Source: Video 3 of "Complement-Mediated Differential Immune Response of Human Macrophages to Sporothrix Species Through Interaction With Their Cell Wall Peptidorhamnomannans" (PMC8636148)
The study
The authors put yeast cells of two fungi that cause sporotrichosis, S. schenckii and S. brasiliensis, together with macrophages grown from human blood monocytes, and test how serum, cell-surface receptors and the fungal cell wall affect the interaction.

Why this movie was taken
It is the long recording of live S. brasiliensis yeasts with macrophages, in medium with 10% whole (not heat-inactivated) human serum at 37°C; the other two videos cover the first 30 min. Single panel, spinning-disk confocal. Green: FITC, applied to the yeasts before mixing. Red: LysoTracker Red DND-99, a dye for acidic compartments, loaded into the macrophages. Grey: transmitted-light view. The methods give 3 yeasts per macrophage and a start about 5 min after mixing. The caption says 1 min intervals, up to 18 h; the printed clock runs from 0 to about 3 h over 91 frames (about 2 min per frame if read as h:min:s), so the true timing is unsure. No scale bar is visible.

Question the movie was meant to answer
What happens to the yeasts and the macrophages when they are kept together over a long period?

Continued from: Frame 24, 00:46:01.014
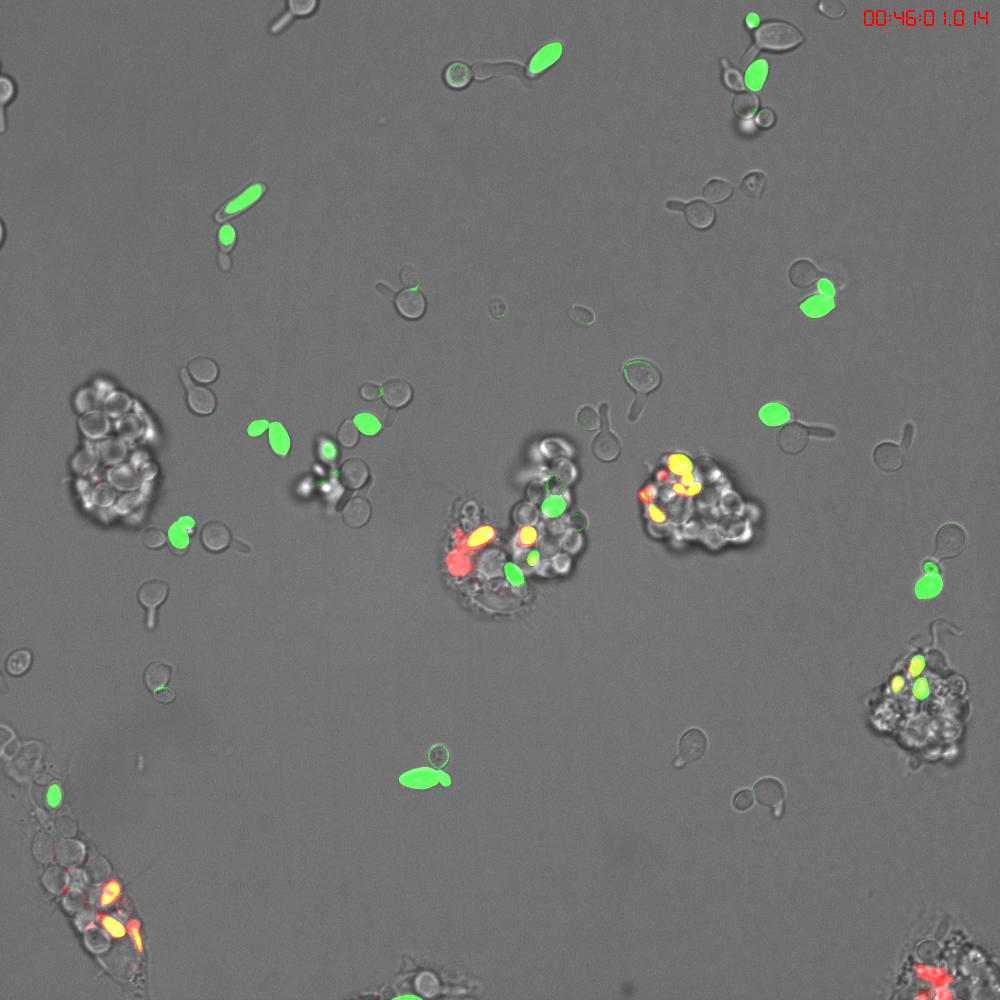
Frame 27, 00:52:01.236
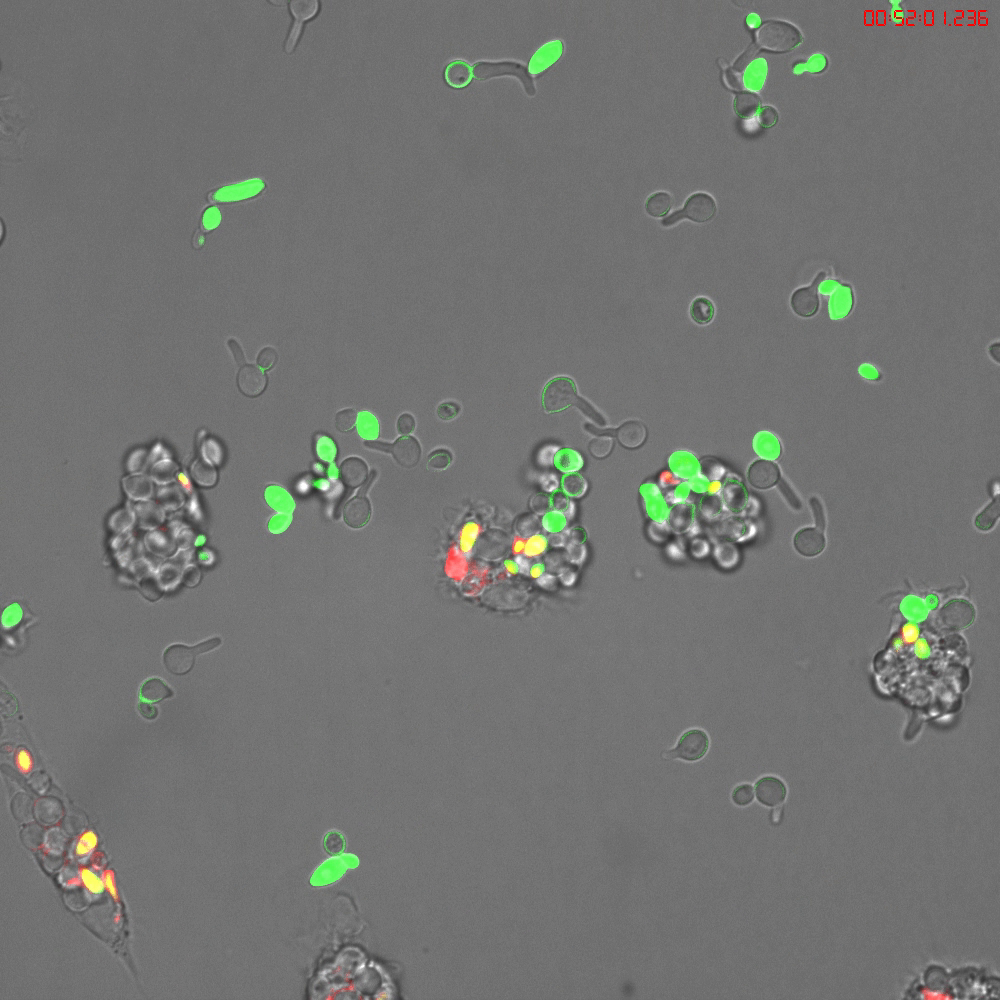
The macrophages keep acidifying new catches, but acidification may be reversible. In the lower-left macrophage, the FITC body caught at about 46 minutes shows a trace of LysoTracker at 48 and a strong signal by 50, so lysosomes probably fused within minutes. The right-hand central macrophage goes the other way: its upper double-labelled body loses LysoTracker by 48 minutes and its left one by 50, leaving large FITC-bright bodies. Phagosome leakage or failed proton pumping would explain this, and other cells keep their signal. In other macrophages, hyphae of Candida albicans growing inside phagosomes cause repeated proton leaks, some of which are repaired (PMC6134096). A focus change around 50 minutes could still contribute. In the lower central cell, a small double-labelled body again lies where the unacidified one appeared at 46 minutes, so no lasting loss occurred there.

The right-edge macrophage captures a FITC-filled budded yeast, surrounding it with fine projections but not yet acidifying it. Another macrophage extends a ruffled sheet toward a budded yeast drifting nearby.

Fungal growth continues: a stationary yeast's tube now projects past its FITC-filled neighbour, and other free yeasts carry visibly longer tubes.

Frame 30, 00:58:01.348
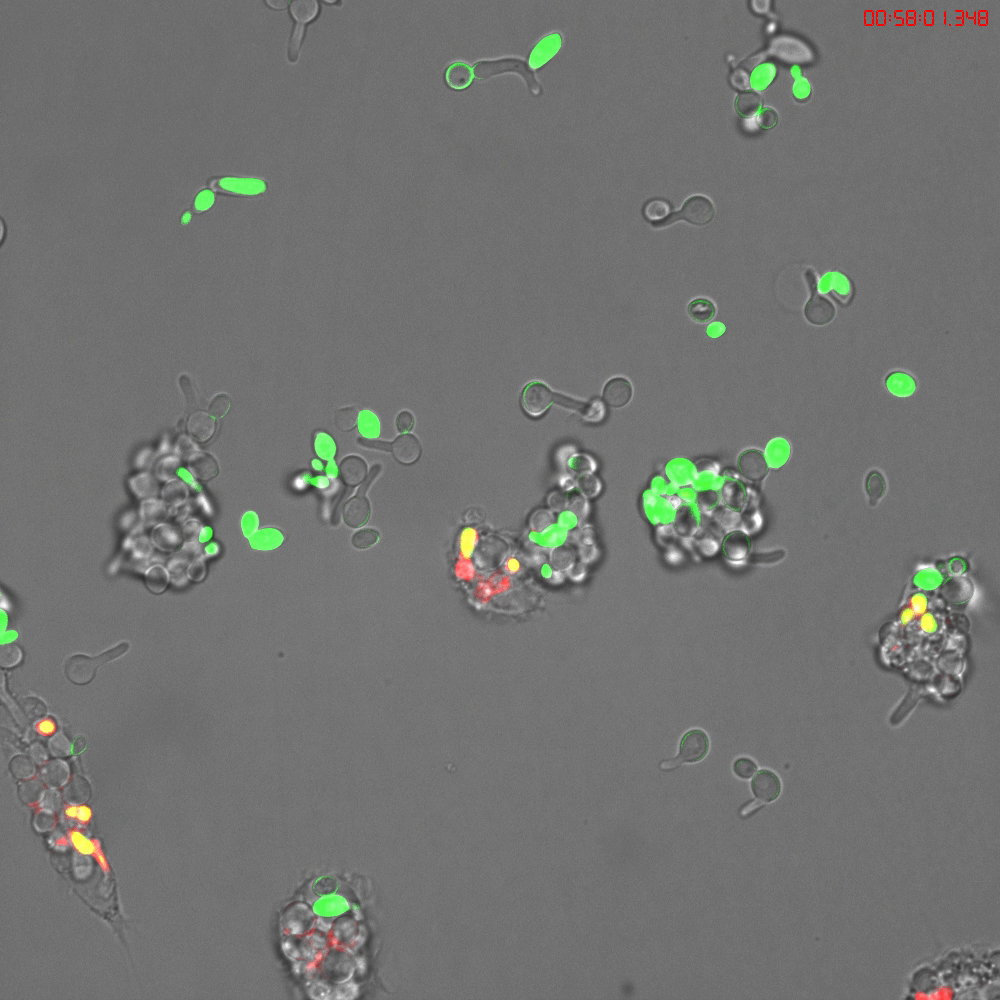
The macrophages are diverging: spread, mobile cells keep capturing and acidifying yeasts, while rounded, yeast-packed ones show less LysoTracker. The bottom macrophage surrounds a FITC-filled budded yeast and its wall-labelled neighbour with a ruffled cup by 54 minutes and draws both inward by 58, still without LysoTracker. The lower-left macrophage catches a wall-labelled budded yeast in a side ruffle at 56 and pulls it against its body, while its older phagosomes stay LysoTracker-rich.

By 58 minutes, the right-hand central macrophage has lost its remaining LysoTracker signal, and most bodies in the yeast-packed member of the central pair lose theirs between 56 and 58. Their spread neighbour stays acidic, so bleaching of the dye is unlikely to be the whole cause. The labelled walls of yeasts at the packed cell's outer end vanish in the same interval, however, so this cluster probably tilted out of focus and a true loss of acidity there is uncertain.

Free yeasts lengthen their tubes, and a tube now projects farther from the right-edge macrophage, so contact or uptake may not stop growth.

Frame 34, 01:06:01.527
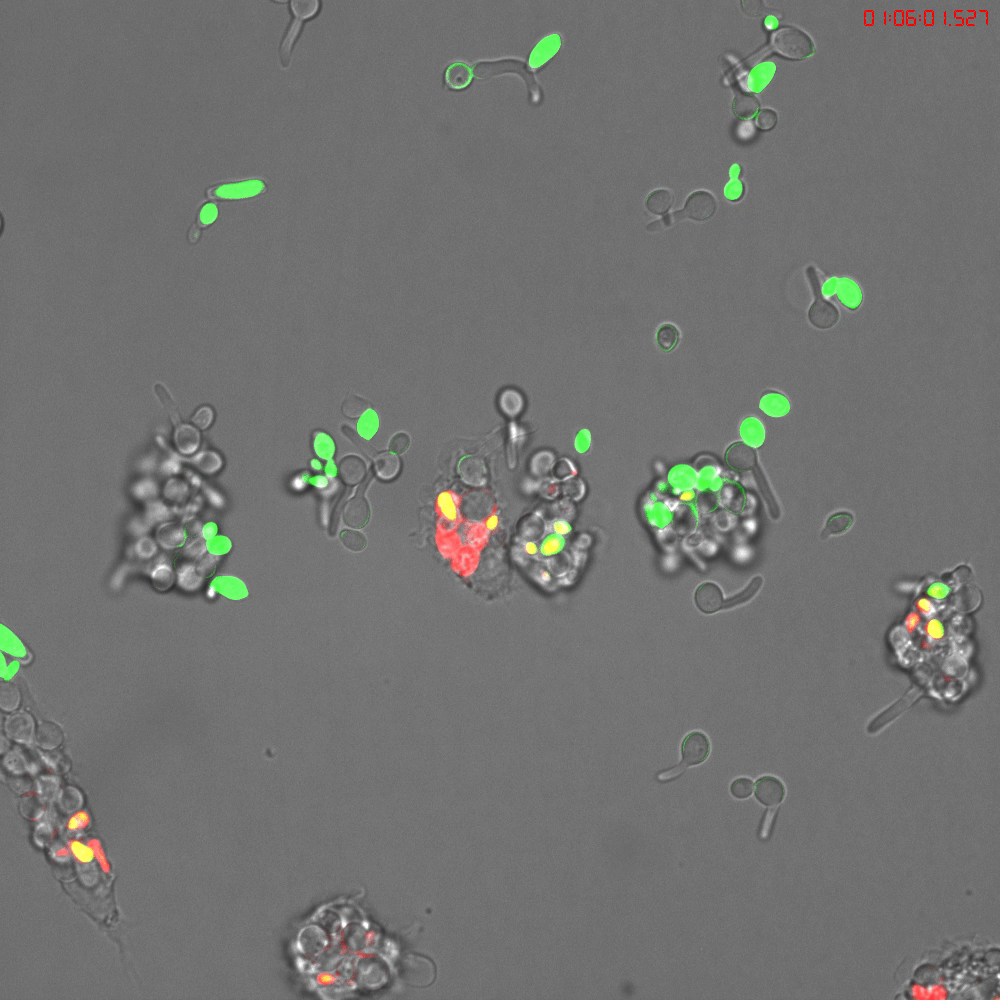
Some macrophages show acidic phagosomes again even while packed with growing yeasts. In the yeast-packed member of the central pair, LysoTracker returns to one FITC body at about 60 minutes and to several by 66, which fits either a transient loss of acidity or cargo tilting back into focus. The right-hand central macrophage regains only one small double-labelled spot, so most of its cargo stays unacidified.

The spread neighbour's acidic compartment enlarges, probably through lysosome clustering or fusion. Its fine projections reach a tube-bearing chain at 62–64 minutes and its ruffled edge surrounds one yeast by 66. The right-edge cell's FITC body caught earlier is now gaining LysoTracker, as expected of a maturing phagosome. The bottom macrophage's new catch instead disappears by 64 minutes without gaining detectable LysoTracker, probably by leaving focus.

Fungal growth continues: the tube on the right-edge cell is clearly longer, and a tube-bearing yeast comes loose from the right-hand central macrophage and drifts off, so growth continues despite contact and capture remains reversible.

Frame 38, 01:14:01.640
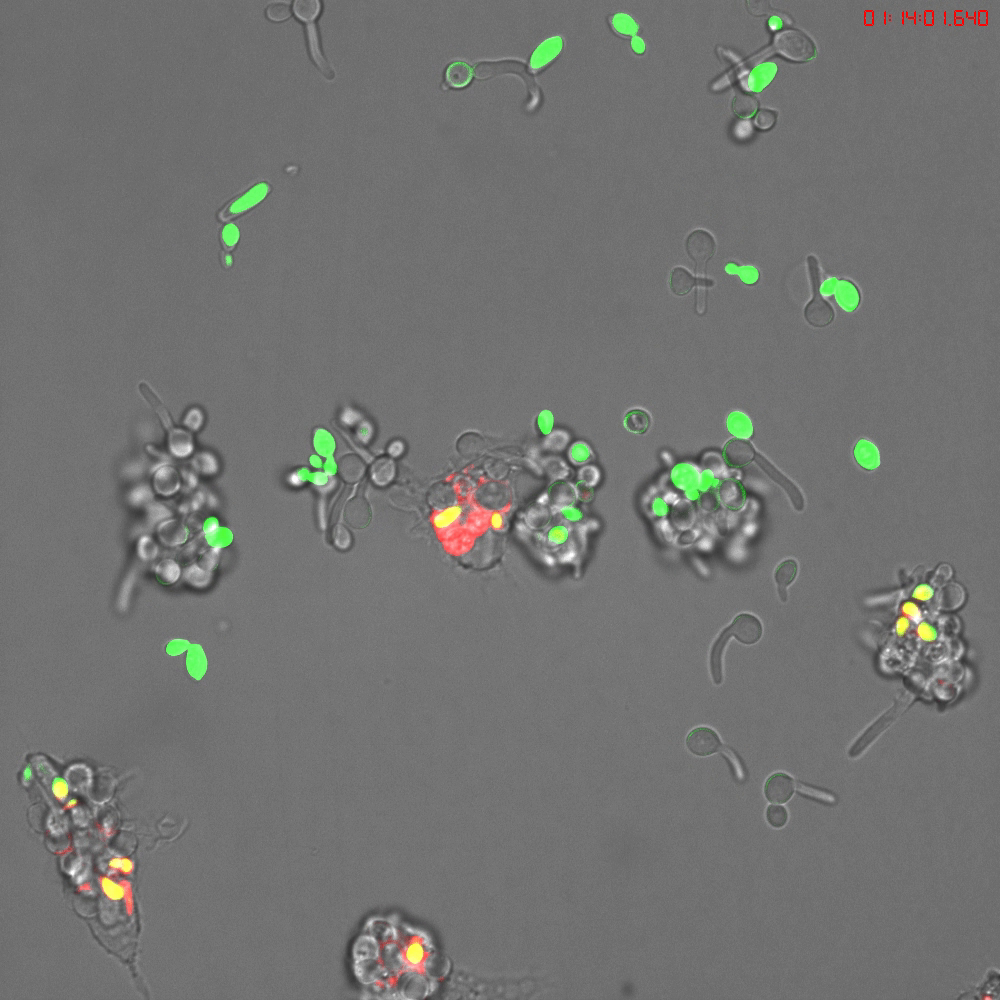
The spread macrophages keep delivering lysosomes to new catches, while the fungus grows. As the lower-left macrophage crawls into view, it encloses the FITC-filled chain at its rear. One body gains LysoTracker between 10 and 14 minutes past the hour, while the elongated body beside it loses most of its FITC but keeps its outline. Acid quenching, leakage or protein digestion could explain this, though it never clearly gains LysoTracker. The bottom and right-edge macrophages also acidify further bodies.

The spread central macrophage pulls the tube-bearing yeast downward against its body. LysoTracker spots then appear around nearby yeasts, probably lysosomes gathering there, and fine projections reach the next fungal cluster. Its yeast-packed partner loses most LysoTracker signal again by 12 minutes and regains only a little, so its recovery was unstable or partly a focus effect.

Tubes on free yeasts and on those attached to the right-edge and right-hand central macrophages lengthen further, and the far-left cell loses another FITC-filled yeast to drift.

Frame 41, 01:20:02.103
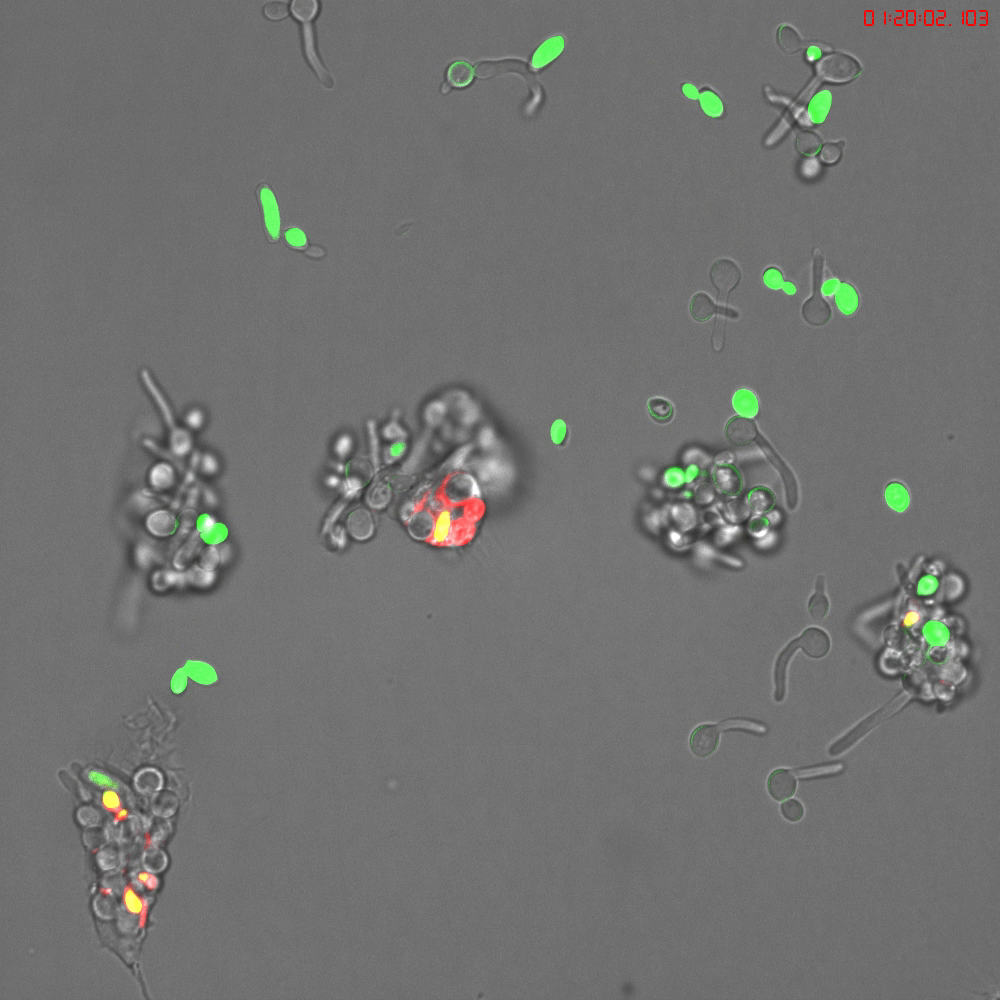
The central macrophages are pulling fungal clusters together. By 01:16 the yeast-packed partner lifts out of the focal plane, while free yeasts stay sharp, and comes to overlie its spread neighbour. That neighbour withdraws its broad, thin edge, rounds up around its still-strong LysoTracker compartment and closes on the tube-bearing cluster beside it. Actomyosin contraction through adhesions to the yeasts probably drives this; the partner's vanished FITC signal reflects its movement, not digestion.

The right-edge macrophage's cargo also shifts. By 01:16 two double-labelled bodies give way to FITC-bright ones without LysoTracker, while one between them stays acidic and unchanged in size. One replacement is about twice the area of the body it succeeds and has a labelled bud wall newly in view, so different yeasts rolling into the section explain this at least as well as leaking phagosomes. The tube projecting from this cell keeps lengthening, as do several free tubes.

The lower-left macrophage keeps its acidic phagosomes and spreads a ruffled sheet toward a free FITC-filled pair. Its elongated yeast regains FITC by 01:20, so the earlier dimming probably was not digestion or permanent leakage.

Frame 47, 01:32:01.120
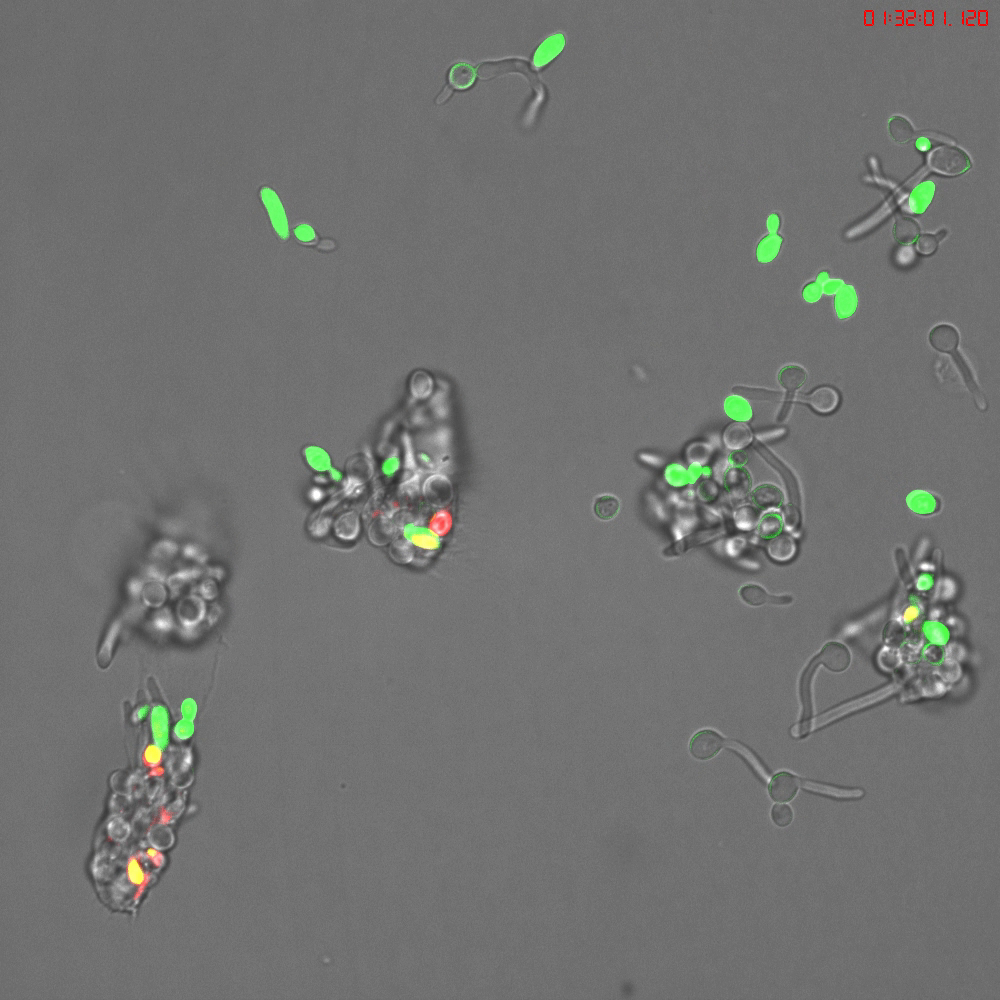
Acidification is failing even in macrophages that had sustained it. In the central macrophage, the large LysoTracker-rich compartment shrinks steadily from about 01:24, leaving one small rimmed body and a partly double-labelled yeast by 01:32. Progressive loss of proton pumping or membrane integrity is probable, though the cell's tilt may hide some of it. A FITC-filled yeast drifts onto its partner at 01:24 and fades to a speck without gaining LysoTracker, probably by leaving focus.

The far-left macrophage, already bristling with tubes and without detectable LysoTracker, bulges a thin, clear, rounded outline from its side at 01:22. It swells to about three yeast diameters by 01:32, probably a large membrane bleb and a possible sign of lytic death.

The lower-left macrophage still captures: its ruffles catch the FITC-filled pair at 01:22 and pull it in by 01:28 as the cell withdraws its tail. Its elongated yeast finally gains LysoTracker from 01:22, then loses it between 01:30 and 01:32, so that acidification appears transient. The far-left cluster swings toward this cell, with thin strands between them that may be pulling it.

Tubes lengthen on free yeasts and the right-edge cell, and more project from the right-hand central cell, which catches a drifting tube-bearing pair but loses another yeast.

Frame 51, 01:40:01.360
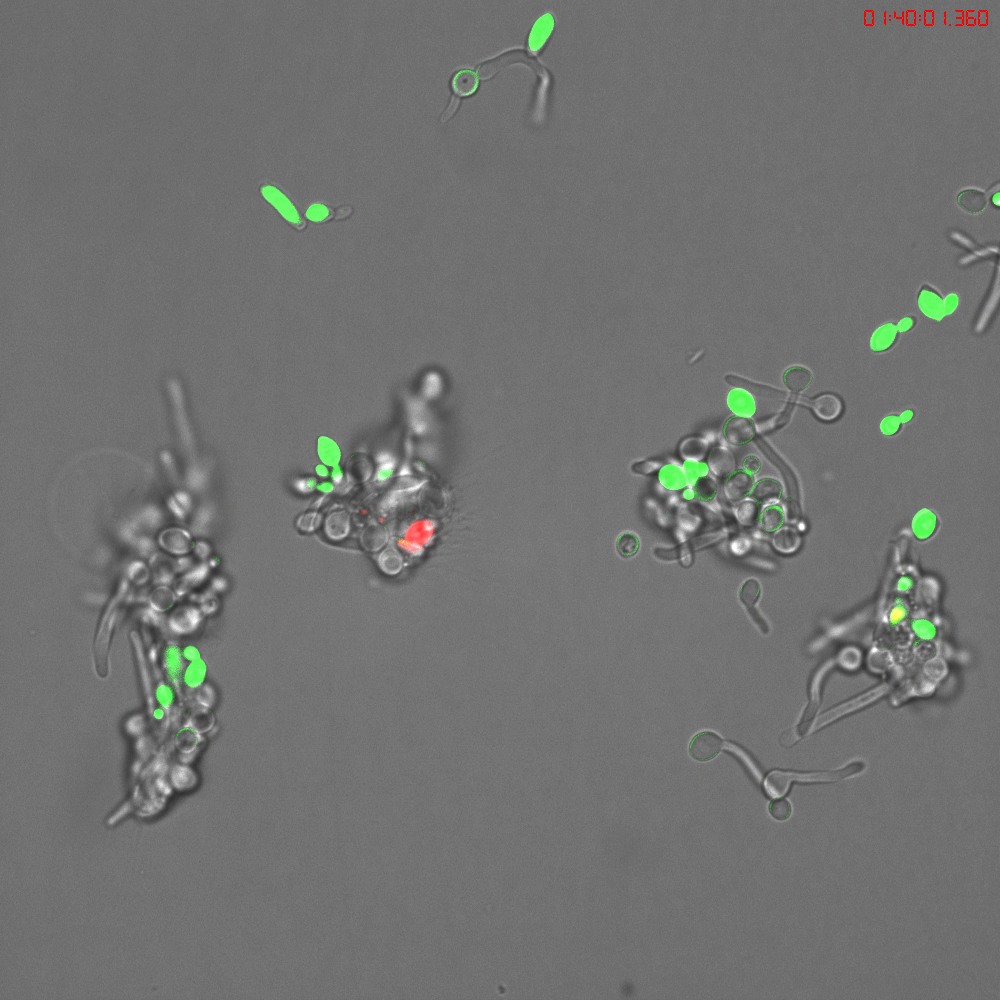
The lower-left macrophage abruptly loses lysosomal acidity throughout. Nearly all its LysoTracker signal disappears between 01:32 and 01:34, leaving only traces that are gone by 01:40. Its foremost captured yeasts keep FITC, so acidity is lost around cargo still in view, and the small lysosomal spots between its yeasts go too. Loss from many compartments at once points to a whole-cell failure, such as lysosome rupture, energy collapse or death. The rear yeasts lose FITC at the same time, however, so contraction or tilting of the cell accounts for part of it. The cell mass is drawn up against the far-left macrophage, and a fungal tube now protrudes from its rear. The far-left cell's thin, rounded bulge keeps swelling, to about four yeast diameters by 01:40. Lytic death of either cell is possible but not proven.

The central macrophage keeps one acidic body beside its fine projections. It fills in from a rim to a solid spot, but the cell's total LysoTracker area does not recover. Its double-labelled yeast loses FITC as LysoTracker remains, through quenching or leaving focus. The right-edge cell still keeps one acidic yeast although tubes have projected from it for nearly an hour, so tube growth alone need not abolish acidity at once. Tubes from the left-hand cells lengthen or come into view, consistent with continued fungal growth.

